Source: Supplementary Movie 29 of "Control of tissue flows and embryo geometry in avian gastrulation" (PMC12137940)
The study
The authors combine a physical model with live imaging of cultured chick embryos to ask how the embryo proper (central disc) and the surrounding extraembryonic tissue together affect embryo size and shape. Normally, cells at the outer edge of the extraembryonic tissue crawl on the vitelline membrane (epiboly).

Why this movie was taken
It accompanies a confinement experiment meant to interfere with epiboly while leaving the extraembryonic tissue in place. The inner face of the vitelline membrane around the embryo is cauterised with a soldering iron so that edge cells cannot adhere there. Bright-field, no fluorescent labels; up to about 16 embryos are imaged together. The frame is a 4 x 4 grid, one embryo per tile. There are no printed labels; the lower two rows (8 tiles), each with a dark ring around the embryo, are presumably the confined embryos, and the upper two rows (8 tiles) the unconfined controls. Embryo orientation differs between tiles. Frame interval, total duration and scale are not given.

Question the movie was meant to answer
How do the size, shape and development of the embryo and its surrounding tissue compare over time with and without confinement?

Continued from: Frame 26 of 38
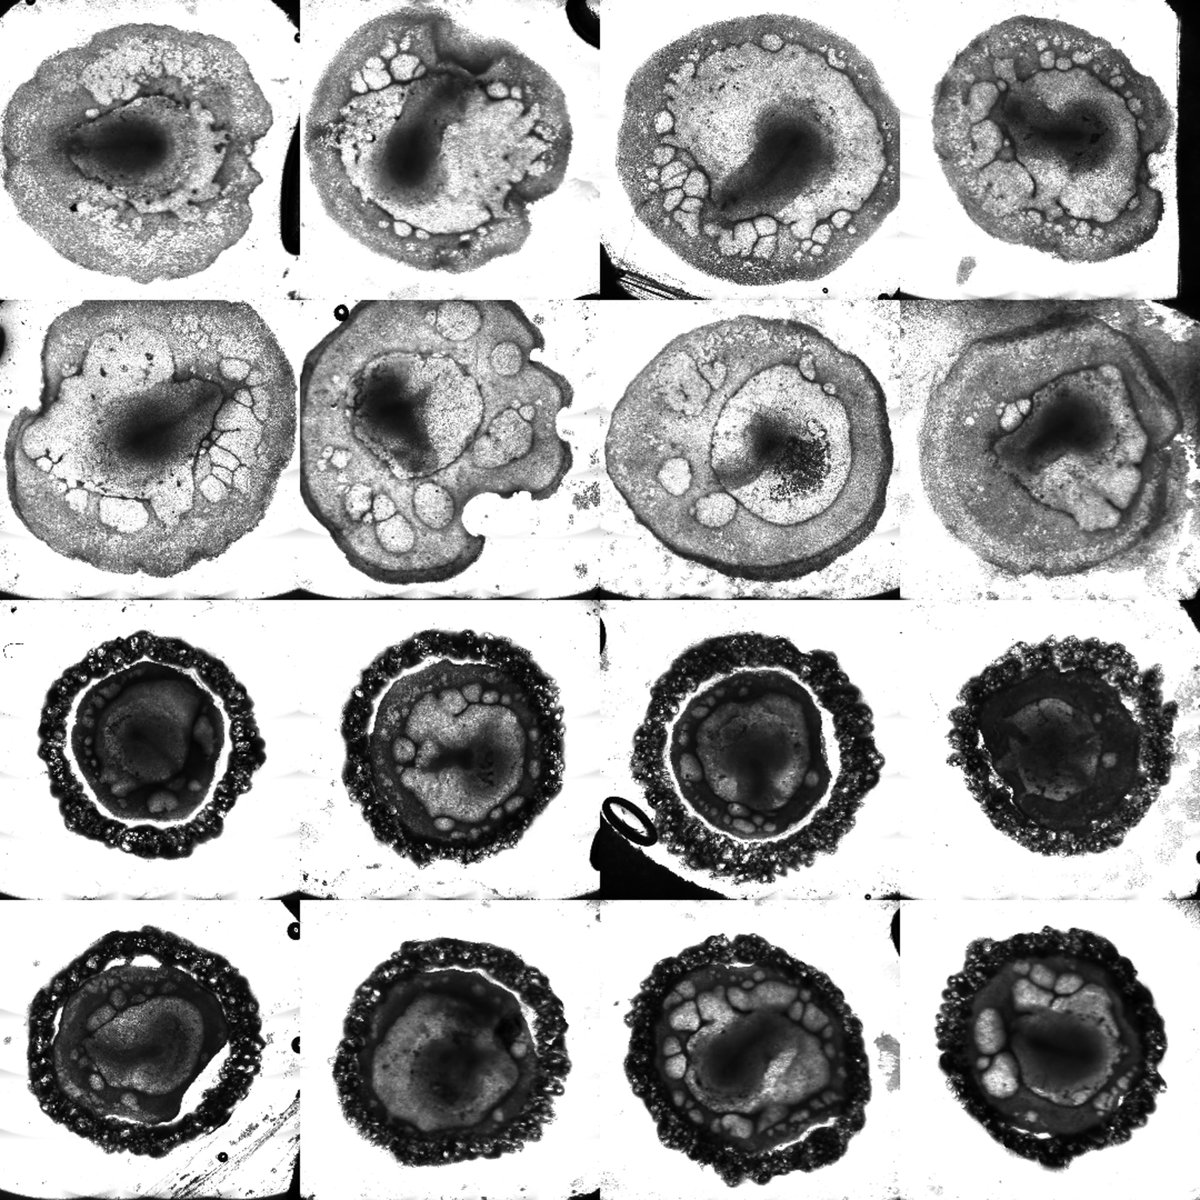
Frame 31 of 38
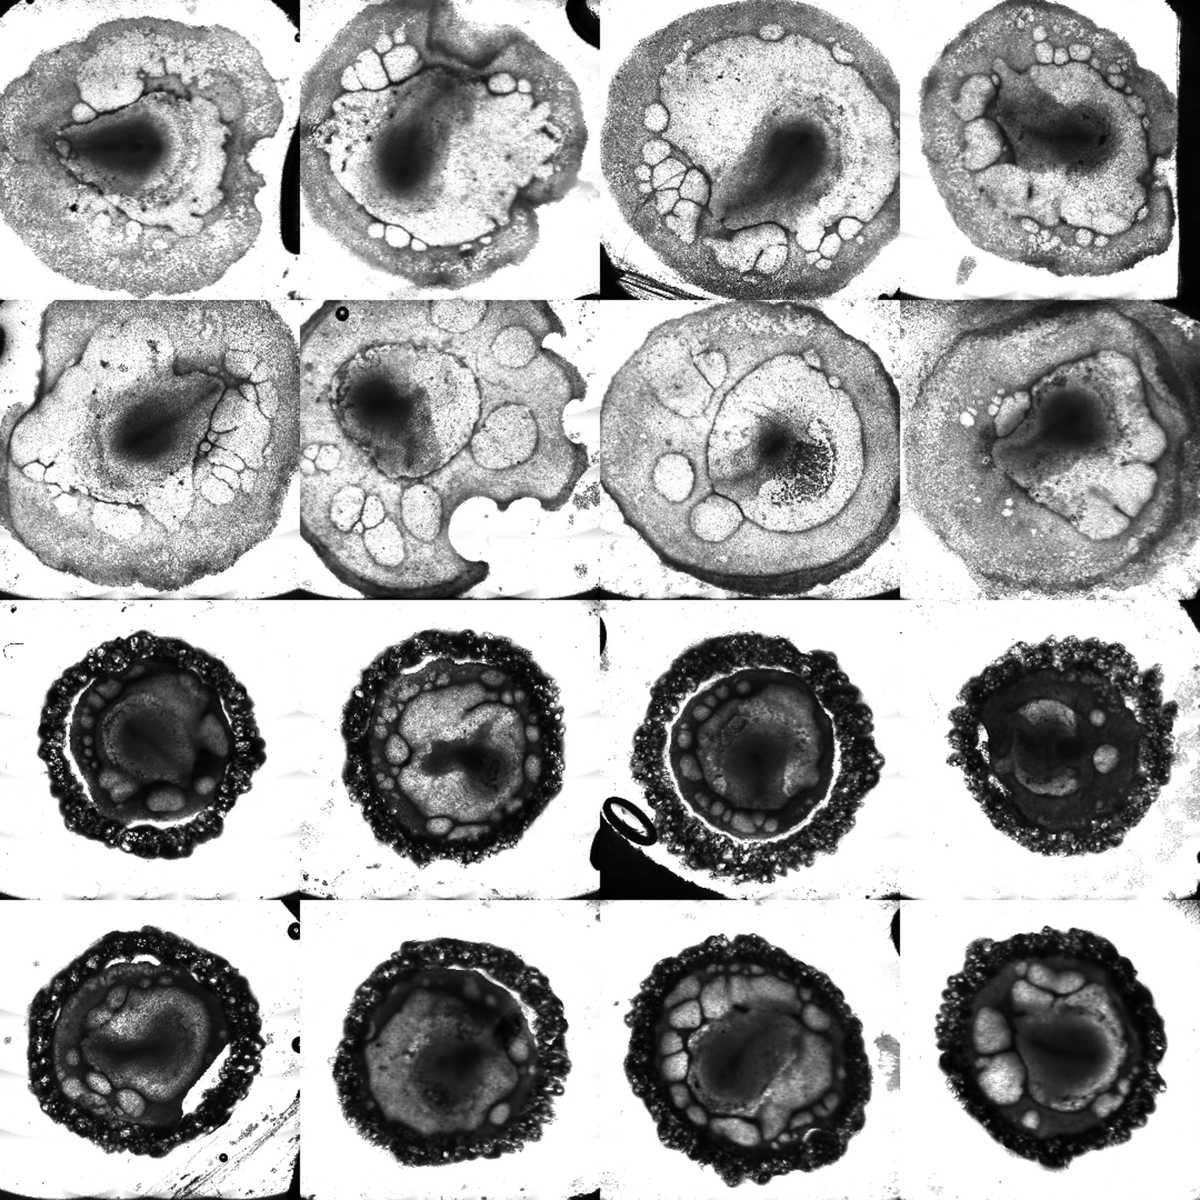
The posterior streak is changing in the controls: its dense tissue pales or shortens while the anterior end stays thick. In the seventh control the bar fades into a pale fan behind a compact dense mass, in the eighth and sixth the densest tissue rounds up beside a paler wedge, and the second's streak thins at its base. Because several embryos share this, ingressed cells leaving the posterior streak and spreading as mesoderm are a likely cause, more so than a fold in one embryo.

Confined embryos also progress. The fifth's elongated centre is now a clearer curved bar, supporting the earlier streak reading. The third's bar broadens into a rounded dense region, and the first keeps a narrow oblique bar. The sixth has a short tapered mass, and the fourth a dark band between two pale arcs; either could be a streak.

Confined edge cells are not wholly stalled. The burn itself stays put, so gaps close because the margin advances. The first embryo closes much of its gap along one side, the seventh nearly closes its remaining one, and the second's shrinks to short slits, but the fifth keeps its large gap. Control discs still in view widen by up to about a tenth, and pale patches enlarge in both groups, some merging in the first and fifth controls.

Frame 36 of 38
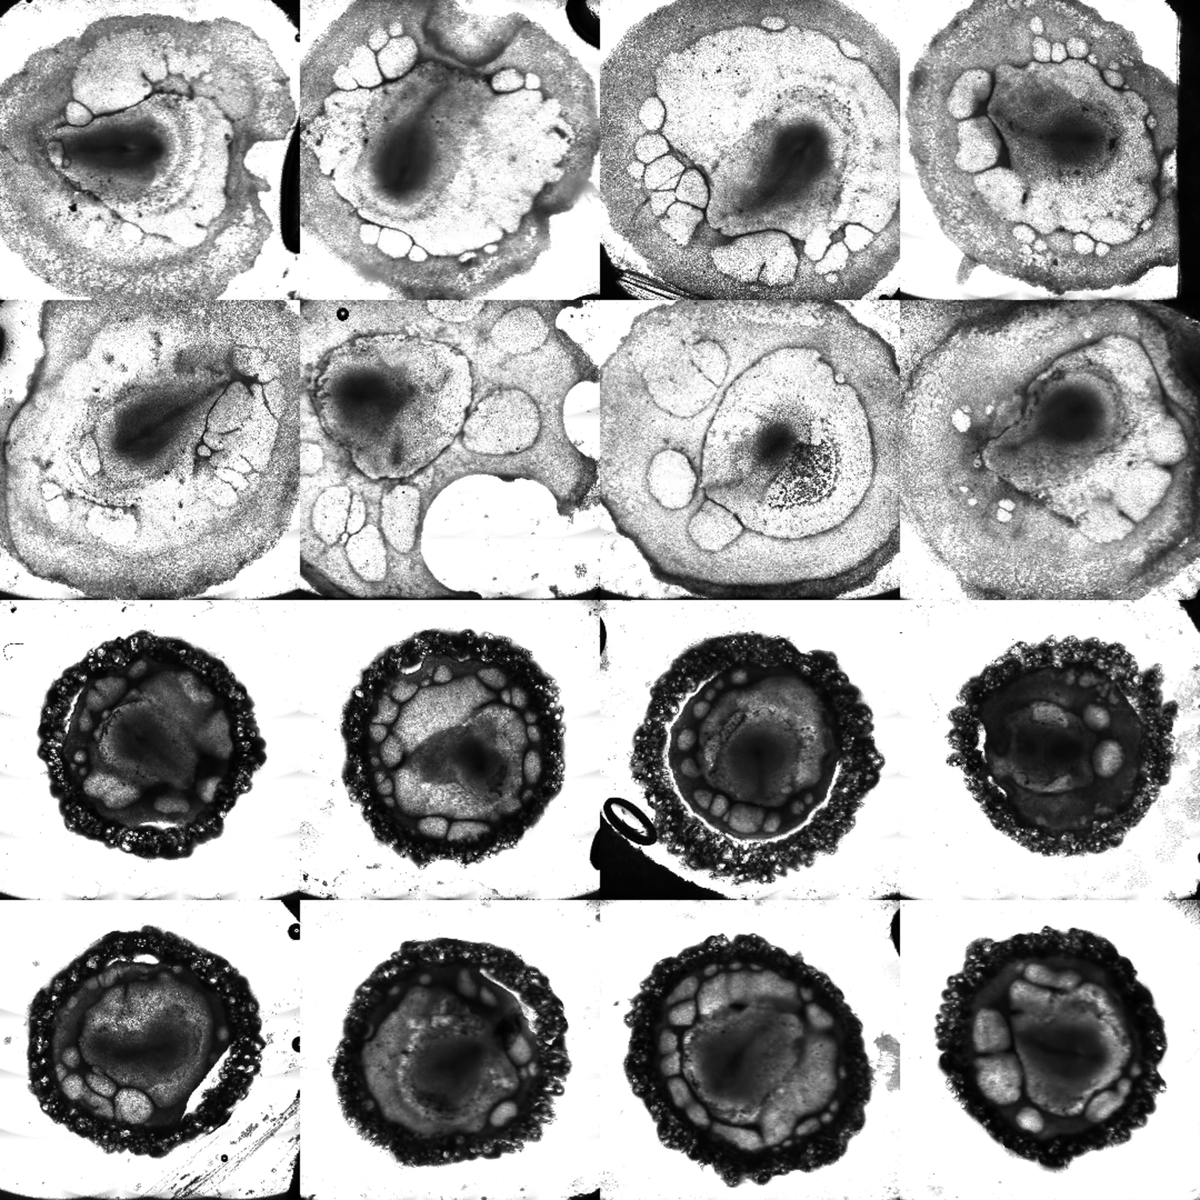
Edge cells keep spreading the unconfined sheets, and where the margin lacks grip the sheet gives way, probably under tension. In the sixth control, the largest notch had held its size, but now balloons by about half into a broad, smooth-edged hole as the rim beside it is carried outward. Its rounding suggests that tissue is retracting under pull, not simply being left behind. The fifth control loses more of the strands between its pale patches.

The posterior streak goes on paling in the controls: the third's dense region shortens, and the sixth's and eighth's become nearly round. The second confined embryo follows a similar course, its angular bar becoming a dense mass with a paler wedge behind it. The fifth's bar straightens, and a fine dark midline in the third and eighth may be the primitive groove. In the fourth, the pale arcs shrink and two dense bodies lie along the band without a clear bar, so its stage is uncertain.

Confined edge cells use up the little space they have. The first embryo's gap shrinks to short slits, the second's nearly closes and the seventh's can no longer be seen. The fifth's large gap, a slit beside the sixth and a long narrow gap along much of the third's margin persist. The sheets remain far smaller than the controls.

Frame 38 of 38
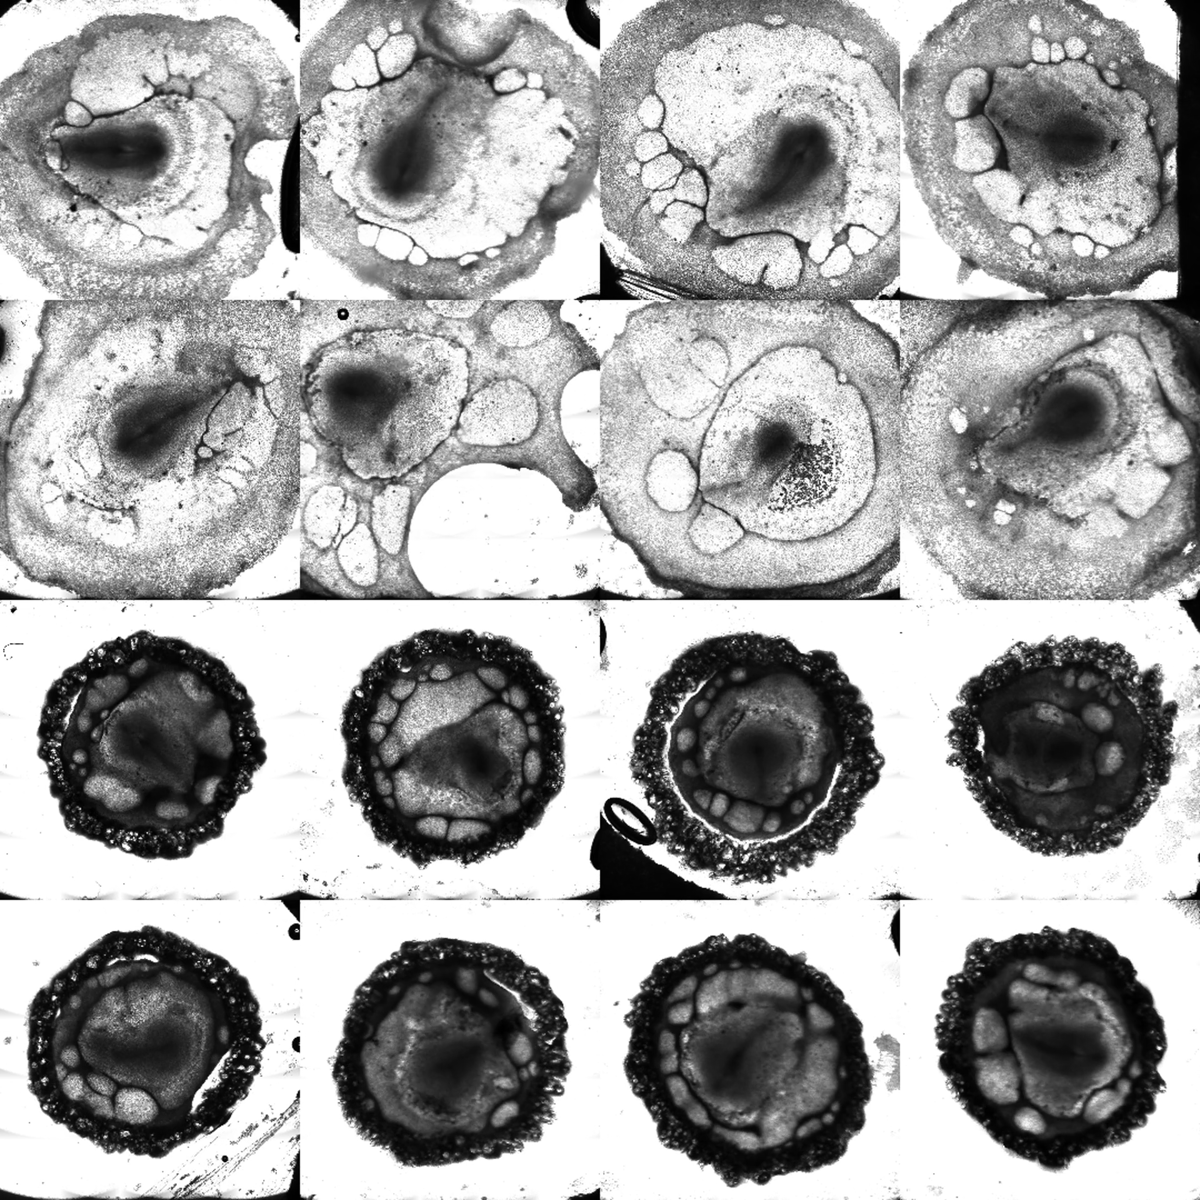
Edge cells in the confined group are still filling the last free membrane. The opening at one side of the first embryo closes, leaving a thin slit at the other. Those beside the second and fourth shrink but remain, the sixth's slit thins, and the third's long, narrow gap is slightly smaller. Even the fifth's large gap loses about a third of its area, so that stretch was advancing slowly rather than permanently stuck. Closing these gaps adds almost nothing to disc size, as expected if the burn denies the cells further grip.

The controls change little over this short interval, except that the sixth's hole widens by about another fifth and presses toward the neighbouring pale patches, while a second notch in its margin also enlarges. Both are consistent with continued tension in its sheet.

Streaks and dense embryo centres hold their form in both groups, though the fourth confined embryo's pale arcs shrink again and its stage stays unclear. Overall, confinement strongly limits spreading and keeps the surrounding tissue compact and dark, yet most confined embryos still form streaks, probably because the driving flow arises within the embryo proper.

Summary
The chick blastoderm gastrulates under two influences: edge cells crawling on the vitelline membrane stretch the sheet outward, while tissue flow in the embryo proper builds the primitive streak. At frame 1 all discs are compact, with no distinct streak. By frame 11 most controls have widened by about a quarter, and the first streaks appear in both groups. By frame 21 most controls are about 1.5 times their starting width, their tissue transmits more light, and all probably have a streak. By frame 31 several have nearly doubled and are leaving view. From about frame 26 the posterior streak pales in several controls while a dense anterior mass remains, probably because mesoderm is spreading away.

Confined sheets advance unevenly. Some margins first retract (frame 11), then creep to the burn, where many are held by frame 31; those that can be measured end roughly 10–20% wider than they began. Six of the eight show a probable streak by frame 31, the first only faintly; the fourth and sixth are less clear. Pale patches enlarge in the area opaca of both groups, so remodelling there continues without large-scale spreading. No frame interval is given. The paper's supplement quotes areas over 15 hours for eight embryos per group, which may be this set.

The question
The movie answers clearly for sheet size, and partly for shape and development. Frames 1, 21 and 31 show unconfined sheets spreading widely while confined ones stay compact, dark and bounded by the burn; final control size is cropped. Gastrulation differs much less between groups: streaks elongate in both, as in the third control and eighth confined embryo (frames 11–21). Confinement therefore does not abolish gastrulation. This agrees with the authors' model, in which an embryo with a fixed edge still becomes pear-shaped and builds a streak, and with bisected avian embryos that form streaks after epiboly is cut off (PMC11424473). Streaks generally appear later and look shorter or fainter in confined embryos, but starting stage, heat damage and darker tissue could contribute. The area pellucida enlarges more in controls: it roughly doubles in width in the seventh control from frame 11 to 38, but grows by perhaps a quarter in the third confined embryo. Merging patches blur its boundary in many others.

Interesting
1. Pale patches enlarge and press together like foam, leaving thin strands, in both groups (frames 11–38). Fluid-filled compartments may be inflating beneath the sheet; yolk clearance is an alternative. I am confident of the pattern, not the cause. Optical sectioning, fluid tracers and ion-transport inhibitors would test it.

2. The sixth control's margin, nearly continuous at first, develops smooth notches that never fill; the largest is steady from frame 26 to 31, then nearly doubles in area by frame 38. Local loss of grip plus tension from the crawling rim may explain this; in older chick embryos, raised tension makes cuts gape wider and longer (PMC10241863). I am moderately sure, from one embryo. Matched gaps in the margins of confined and free sheets, with laser cuts to measure recoil, would test it.

3. Dark specks form a fan in the area pellucida around and ahead of the seventh control's streak, already visible by about frame 11 and persisting to the end. They could be yolk-rich lower-layer cells, displaced or dissociating, or dying cells. I am sure they persist, but unsure of their identity. They are most prominent in this embryo; smaller groups appear in others, such as the sixth control and second confined embryo near frame 16. Hypoblast and endoderm markers, a cell-death stain and sectioning would separate these.

